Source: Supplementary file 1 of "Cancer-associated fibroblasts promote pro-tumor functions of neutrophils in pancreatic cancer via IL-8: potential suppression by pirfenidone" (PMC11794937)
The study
The authors isolate neutrophils from the blood of healthy volunteers and test in culture how they respond to medium conditioned by cancer-associated fibroblasts (CAF-CM). The CAFs are WI38 human fibroblasts cultured for 4 days in medium from MIA PaCa-2 pancreatic cancer cells.

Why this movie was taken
It belongs to the neutrophil life span assay. Neutrophils were stained with CellTracker Red (red, labels the cells), and SYTOX Green (green, a DNA dye that enters cells whose membrane is no longer intact) was added to the medium, with or without CAF-CM. There are two such AVI files, and neither the caption nor the frames say which condition this one shows. Single panel, confocal microscope (FV10i), one frame every 30 min; the printed clock runs from about 9 s to 1 day 0 h 30 min. No scale bar. The green elongated shapes in the first frame are not identified by the paper.

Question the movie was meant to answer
How do the red and green signals of the neutrophils change over about 24 h in this culture condition, and when?

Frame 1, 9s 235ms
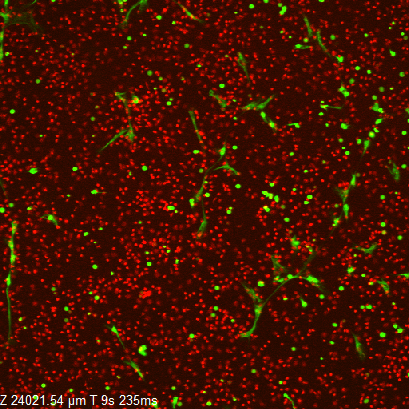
Human blood neutrophils are short-lived, non-dividing cells, and most die within about a day in culture unless survival signals such as GM-CSF or G-CSF delay their apoptosis. The assay asks how long they last, with or without factors secreted by cancer-associated fibroblasts; this movie's condition is not stated. CellTracker is held in the cytoplasm of intact cells, while SYTOX stays dark until the plasma membrane fails and it can reach DNA. A dying neutrophil should therefore lose CellTracker and gain SYTOX. Apoptotic cells can exclude SYTOX at first, so its signal marks late apoptosis, necrosis or NET release rather than the start of death.

At the outset the neutrophils are mostly intact: a dense, uneven population of about 2,000 small, round CellTracker-positive cells, with roughly 140 compact bodies in the SYTOX channel. These are probably neutrophils that died during or soon after isolation. Many look wider than the CellTracker-positive cells, as nuclei that have loosened and swollen would, though saturated signal could exaggerate their size.

Spindle-shaped and branched bodies, many neutrophil diameters long, also fill that channel. They resemble spread fibroblasts, but none shows a single large nucleus, which SYTOX should pick out in a dead spread cell, and hair-thin threads run from them past several compact dead bodies. Only conditioned medium is described as the treatment, so DNA drawn out of neutrophils damaged in handling is the likelier reading, not proven by one frame.

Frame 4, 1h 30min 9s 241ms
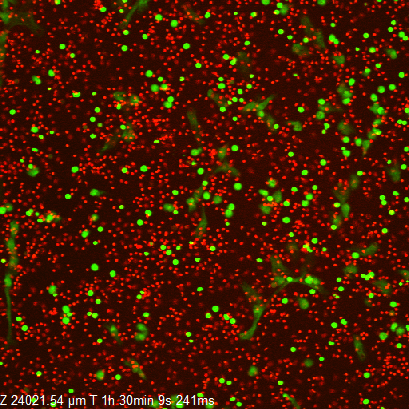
A minority of the neutrophils are losing membrane integrity, while most still hold CellTracker and remain dense. SYTOX-positive bodies rise from about 140 to 230, and most of that gain comes in the first 30 minutes, when the newly added dye may also still be filling cells that were already leaky. Several begin as neutrophil-sized or smaller specks and swell in place into bright discs. The CellTracker-positive cells around them keep rearranging, as live, motile neutrophils would, although some movement in the first half hour may be settling. SYTOX is probably entering these cells as their chromatin loosens and the nucleus expands. That fits necrotic lysis or an early NET-like death better than the shrinkage of apoptosis; in stimulated human neutrophils, swelling chromatin is what bursts the membrane (PMC6138659). Saturated signal could still exaggerate the size.

The elongated shapes stay put but become dimmer, broader and blurred, without crawling or extending processes. That supports dispersing extracellular DNA, perhaps from neutrophils damaged during handling, over healthy fibroblasts, though dye leaking from dying spread cells remains possible.

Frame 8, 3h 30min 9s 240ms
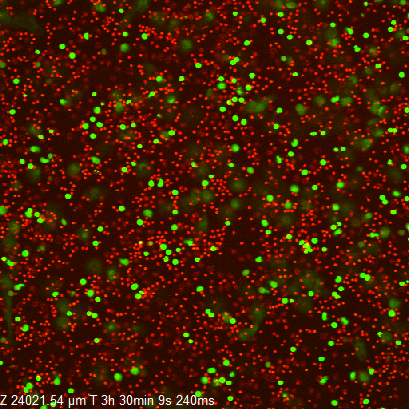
Neutrophil death continues at a low and falling rate, while many of the cells that died early are now losing their compact DNA, so the standing number of bright SYTOX-positive bodies stalls near 235 and slips to about 210 by 3.5 h. New ones still appear among the neutrophils in each half hour, but the CellTracker-positive population stays dense, so most cells keep intact membranes.

The dead cells follow two courses. Many of the swollen discs broaden and fade into diffuse halos, a few with hollow centres, and the elongated shapes fade gradually in the same way. Chromatin is probably decondensing and spreading out of broken cells, perhaps helped by neutrophil proteases or nucleases. About half of the bodies bright at 1.5 h are still bright two hours later. They remain compact, yet nearly twice as wide as the CellTracker-positive cells, so they are more likely swollen nuclei that have not dispersed than shrunken apoptotic ones, allowing for saturation. Because these and the CellTracker-positive cells remain sharp nearby, bleaching or focus drift alone is unlikely, though some debris may be lifting off.

The shared fading strengthens the extracellular DNA reading of the elongated shapes without proving it. SYTOX signal is therefore not a running total of deaths, since older DNA drops out as new cells die.

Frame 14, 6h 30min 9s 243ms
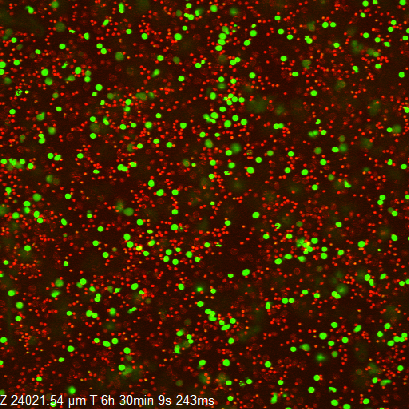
Neutrophil death picks up after a lull. SYTOX-positive bodies stay near 210-220 until about 5 h and then climb to about 280 by 6.5 h, as membrane failures become more frequent and now outpace the loss of older DNA. The rise is scattered across the culture, and most older bodies stay in place. The CellTracker-positive population thins only slightly, so most cells are still intact and there is no mass death. These intact cells are also becoming less motile: about 70% now stay where they were over half an hour, against half at 1.5 h, which may be early decline, firmer adhesion or the end of their initial crawling.

The early diffuse halos and elongated shapes have mostly faded into the background, as dispersing or digested DNA would. A few newer discs also soften, so chromatin release probably continues in some cells. One body near the left edge becomes a cluster of small SYTOX-positive granules from about 5.5 h and keeps that form to 6.5 h, and another granular body lies right of centre. Both could be fragmented apoptotic nuclei, although two cases say little about the population.

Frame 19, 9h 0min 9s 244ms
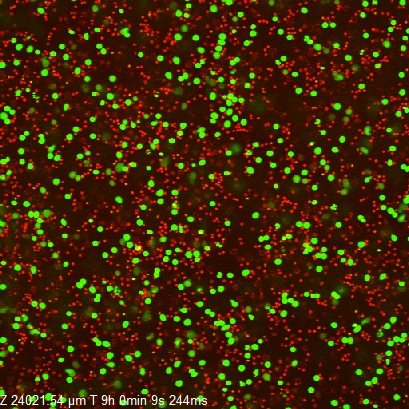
Neutrophils are now dying at the fastest lasting rate seen since the first half hour. About 40 new SYTOX-positive bodies appear in most half hours while most older ones stay in place, so the standing number rises by half, from about 280 to 420, without a synchronized burst. This staggered timing fits neutrophils reaching the end of their lives individually. The survival protein MCL-1 is unstable and short-lived in human neutrophils (PMC4183585). Its loss starts apoptosis, and without phagocytes to clear the cells their membranes later fail; that is probably part of what happens here. The CellTracker-positive population thins by roughly a tenth, so many cells are still intact.

CellTracker signal drops where SYTOX appears, within about half an hour, which suggests that cytoplasm leaks out as dye reaches the nucleus, although strong SYTOX signal could mask what remains. Some discs soften and fade within an hour or two, so chromatin release continues, and one near the lower left is granular at 8.5 h and looser by 9 h, as a fragmenting nucleus might be. Both death routes therefore remain plausible. One culture on its own cannot show whether this pace reflects protection by CAF-CM.

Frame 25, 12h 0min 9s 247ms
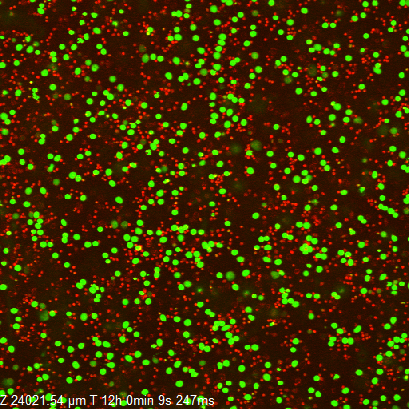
Neutrophils continue to lose membrane integrity one by one, but the wave of death eases at the end of this interval. SYTOX-positive bodies rise from about 420 to 525 by 11.5 h and then stop climbing; the last half hour brings about 17 new ones, against 30-40 in the hours before. The CellTracker-positive population thins by about another tenth. Deaths stay scattered, and many CellTracker-positive cells remain, so a substantial fraction is still intact halfway through the assay.

Most dead cells now keep their DNA compact: over four in five of the bodies bright at 9 h are still bright two to three hours later, including the group in the upper middle, and fewer diffuse halos remain than at 9 h. Chromatin release has therefore probably become a smaller part of the process, with later deaths leaving more stable nuclei, as secondary necrosis after apoptosis would. A few discs still soften and fade, and no long DNA strands appear, so widespread NET formation is not evident.

Faint, hollow CellTracker outlines also lie among the brighter cells, perhaps neutrophils that have leaked cytoplasm or flattened. The remaining cells lose only a little brightness, so bleaching alone is unlikely to explain the thinning, though SYTOX gain is still the firmer evidence of death.

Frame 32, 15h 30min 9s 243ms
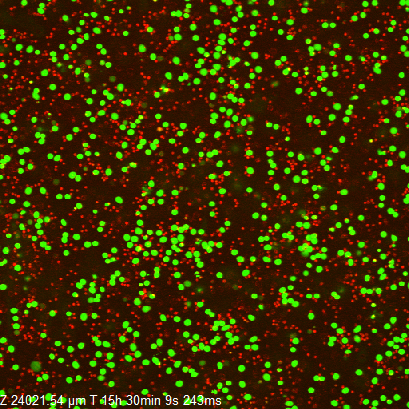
Neutrophils go on dying one by one from 12 to 15.5 h, but far fewer deaths now leave a lasting SYTOX-positive nucleus, so the standing population grows only modestly, from about 510 to 560. Some 15-30 bright bodies appear per half hour, yet about half are gone by the next frame and only a third remain two hours later. The losses are thus mainly of newcomers, while the older nuclei are stable: most bright bodies keep their position and size throughout. The brief ones may be nuclei that disperse at once, or DNA-bearing debris or cells that move. CellTracker-positive cells thin slightly but remain numerous, and more than three quarters of them now stay in place over half an hour, so a substantial fraction has not lost membrane integrity though few are clearly motile.

Bodies carrying both signals remain a minority, no more common than close overlap of two cells could give. A few granular SYTOX-positive clusters, such as those in the lower left at 14.5 h, largely disperse within about half an hour, as fragmenting nuclei might.

Most discs that are dim at 12 h have faded away by 15.5 h, but a few are bright instead, probably because SYTOX has filled them or another cell died there.

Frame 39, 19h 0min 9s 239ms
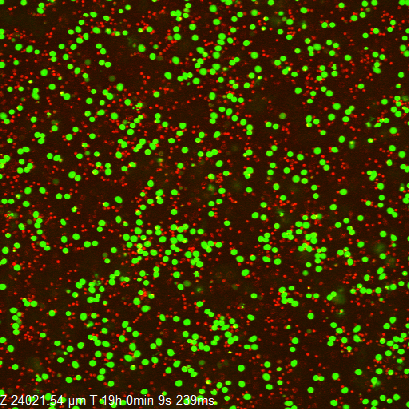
The standing population of dead neutrophils has nearly levelled off between 15.5 and 19 h, at about 560-575, mainly because few new lasting nuclei form. New bright bodies appear at about 15 per half hour, well under half the 7-9 h rate, and most of those lost are newcomers that vanish within an hour. Nuclei already present for two hours are very stable, with about 1% or fewer disappearing per half hour. CellTracker-positive cells stay numerous, thinning by only about 6%, so many neutrophils still seem intact at 19 h and no late collapse has begun. About four in five of them stay in place over half an hour; a motionless cell that excludes SYTOX may be alive and quiescent or already apoptotic, and these dyes cannot tell which.

Some deaths may leave almost no lasting trace. In the lower left at 16 h, a granular SYTOX-positive cluster appears where no bright body stood 30 minutes earlier, and it is gone by 16.5 h. A nucleus probably broke up and scattered as its cell ruptured, although drifting debris or a moving cell carrying DNA could look similar. Such brief events hide some deaths between frames, so the slowing is probably real but its size is uncertain. The few cells carrying both signals remain a minority.

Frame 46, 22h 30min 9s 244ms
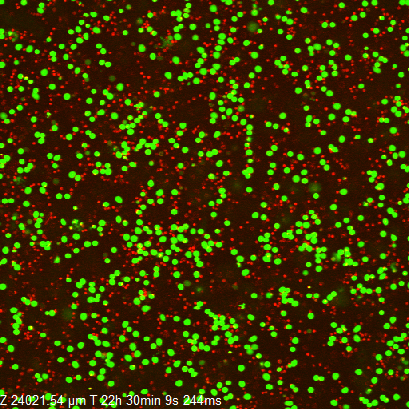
Neutrophils are still dying singly between 19 and 22.5 h, and the SYTOX-positive population rises slowly, from about 575 to 625, rather than holding a strict plateau. Most dead nuclei stay fixed and bright while a few lasting ones are added. A short vertical row right of the upper centre appears only at 22.5 h, where a line of CellTracker-positive cells lay, so it cannot yet be counted as lasting. CellTracker-positive cells remain numerous, so many neutrophils probably still have intact membranes, and no late collapse is visible.

One death at left-middle shows chromatin release in this late phase. A bright disc next to a small body carrying both signals enlarges from 19 to 20 h, becomes a diffuse halo by 20.5 h and is gone by 21 h, while the small body stays in place.

Granular SYTOX-positive clusters also keep appearing for only a frame or so. In the left-middle region they recur at shifting positions from about 20 h, with a large one at 22.5 h among bodies that do not move. They could be nuclei scattering after rupture, drifting debris, or a motile phagocyte carrying DNA-containing debris, perhaps a contaminating monocyte or a live neutrophil, since neutrophils can take up apoptotic neutrophils (PMC10787834). Frames 30 min apart cannot establish that it is one cell, so these clusters should not be counted as deaths.

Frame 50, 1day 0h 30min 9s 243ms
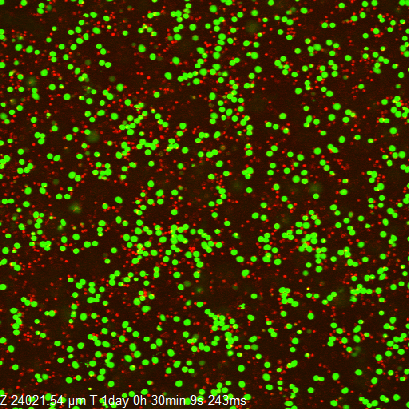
The neutrophils are still dying singly at the end of the assay, with no late collapse: SYTOX-positive bodies rise slowly to about 660, and most nuclei stay fixed and bright to 24.5 h. One death at left-middle can be followed through. The small body carrying both signals that outlasted its neighbour's dispersal has been SYTOX-positive for hours. It enlarges by 23.5 h, swells into a glowing disc by 24 h, and is a diffuse halo around a faint CellTracker remnant at 24.5 h. Its membrane was therefore leaky long before its chromatin spread, and only the final release took about an hour, so some late deaths still end in dispersal rather than a stable nucleus. The large granular cluster nearby is gone by 23 h, leaving a few small specks. Most members of the vertical row also lose their SYTOX signal by 23-23.5 h without leaving a halo, so they were not stable nuclei. More SYTOX-positive bodies now touch or contain CellTracker signal, through incomplete leakage or crowding.

Over the day, SYTOX-positive cells accumulated fastest from about 5.5 to 11.5 h and about four times more slowly after 12 h, while about half the initial number of CellTracker-positive, SYTOX-negative cells remain. Some of these may be apoptotic with intact membranes: in another study over half of untreated human neutrophils were in that state at 24 h (PMC4183585). Whether CAF-CM prolonged survival cannot be read from this culture alone.

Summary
Intact neutrophils hold CellTracker in their cytoplasm and exclude SYTOX. When the membrane fails, SYTOX reaches the DNA, so its gain marks late death of any type, not its onset. At the start most cells were intact, with about 140 SYTOX-positive bodies plus elongated SYTOX-channel shapes that blurred by 1.5 h and had mostly faded by 6.5 h. Neutrophils then died one by one, with no synchronized burst but with clear phases. After a jump in the first half hour, the number of SYTOX-positive bodies stalled to about 5 h, as many early dead cells swelled into discs and faded as halos, probably because their chromatin decondensed and dispersed. From about 5.5 to 11.5 h new deaths came faster and more of their nuclei stayed compact, as secondary necrosis after apoptosis would leave, so dead cells more than doubled. After about 12 h the rise slowed roughly fourfold, because fewer new lasting nuclei formed; older nuclei were stable. CellTracker-positive cells thinned gradually and progressively stopped moving, yet about half remained at the end.

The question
The movie largely answers this for one culture. SYTOX-positive bodies number about 140 at 9 s, 200 at 30 min, 210 at 3.5 h, 280 at 6.5 h, 420 at 9 h, 510 at 12 h, 575 at 19 h and 660 at 24.5 h. CellTracker-positive, SYTOX-negative cells fall from about 2,060 to 1,790 at 6.5 h, 1,420 at 12 h and 1,090 at 24.5 h, with no collapse. Few bodies carry both signals, with a rise only in the last hours that crowding could explain. SYTOX counts underestimate total deaths because some DNA disappears, and nuclei also hide some CellTracker-positive cells. In the paper's other AVI, CellTracker-positive, SYTOX-negative cells fall further, from about 1,930 to 560, bright SYTOX-positive bodies end higher, near 840, and early DNA halos cover several times more area. Neutrophils therefore lasted longer in this movie's culture. That is the direction expected of CAF-CM, since conditioned medium from liver-cancer fibroblasts protects neutrophils from apoptosis (PMC5859264), but neither file is labelled and each shows one field, so which condition this is remains a guess.

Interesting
1. The fate of dead nuclei shifts from frequent swelling and fading in the first hours to mostly stable bodies by 12 h: about half of those bright at 1.5 h last two hours, against about nine in ten at 12 h. Early lytic or NET-like death may give way to apoptosis with secondary necrosis. Confidence is high for the shift and low for the mechanism. Annexin V and caspase-3/7 reporters, citrullinated histone staining, and caspase or PAD4 inhibitors would test it.

2. The elongated shapes fade within hours without crawling, link several dead bodies by fine threads, show no single nucleus, and occur in the other movie too. They are probably DNA drawn out of neutrophils damaged in handling, although dying spread cells are not excluded. Confidence is high for the fading and moderate for identity. DNase at the start, a fibroblast marker, and wells without neutrophils would separate these.

3. After 12 h about half of the newly bright SYTOX-positive bodies vanish within half an hour, and some are granular clusters, though one granular cluster near 6 h kept its form for about two hours. They could be rupturing nuclei, drifting debris, or a phagocyte carrying DNA. Confidence is high that they are brief and low for what they are. Imaging every 1–2 min with CD14 and CD66b labels would show whether one cell moves or separate nuclei break up.

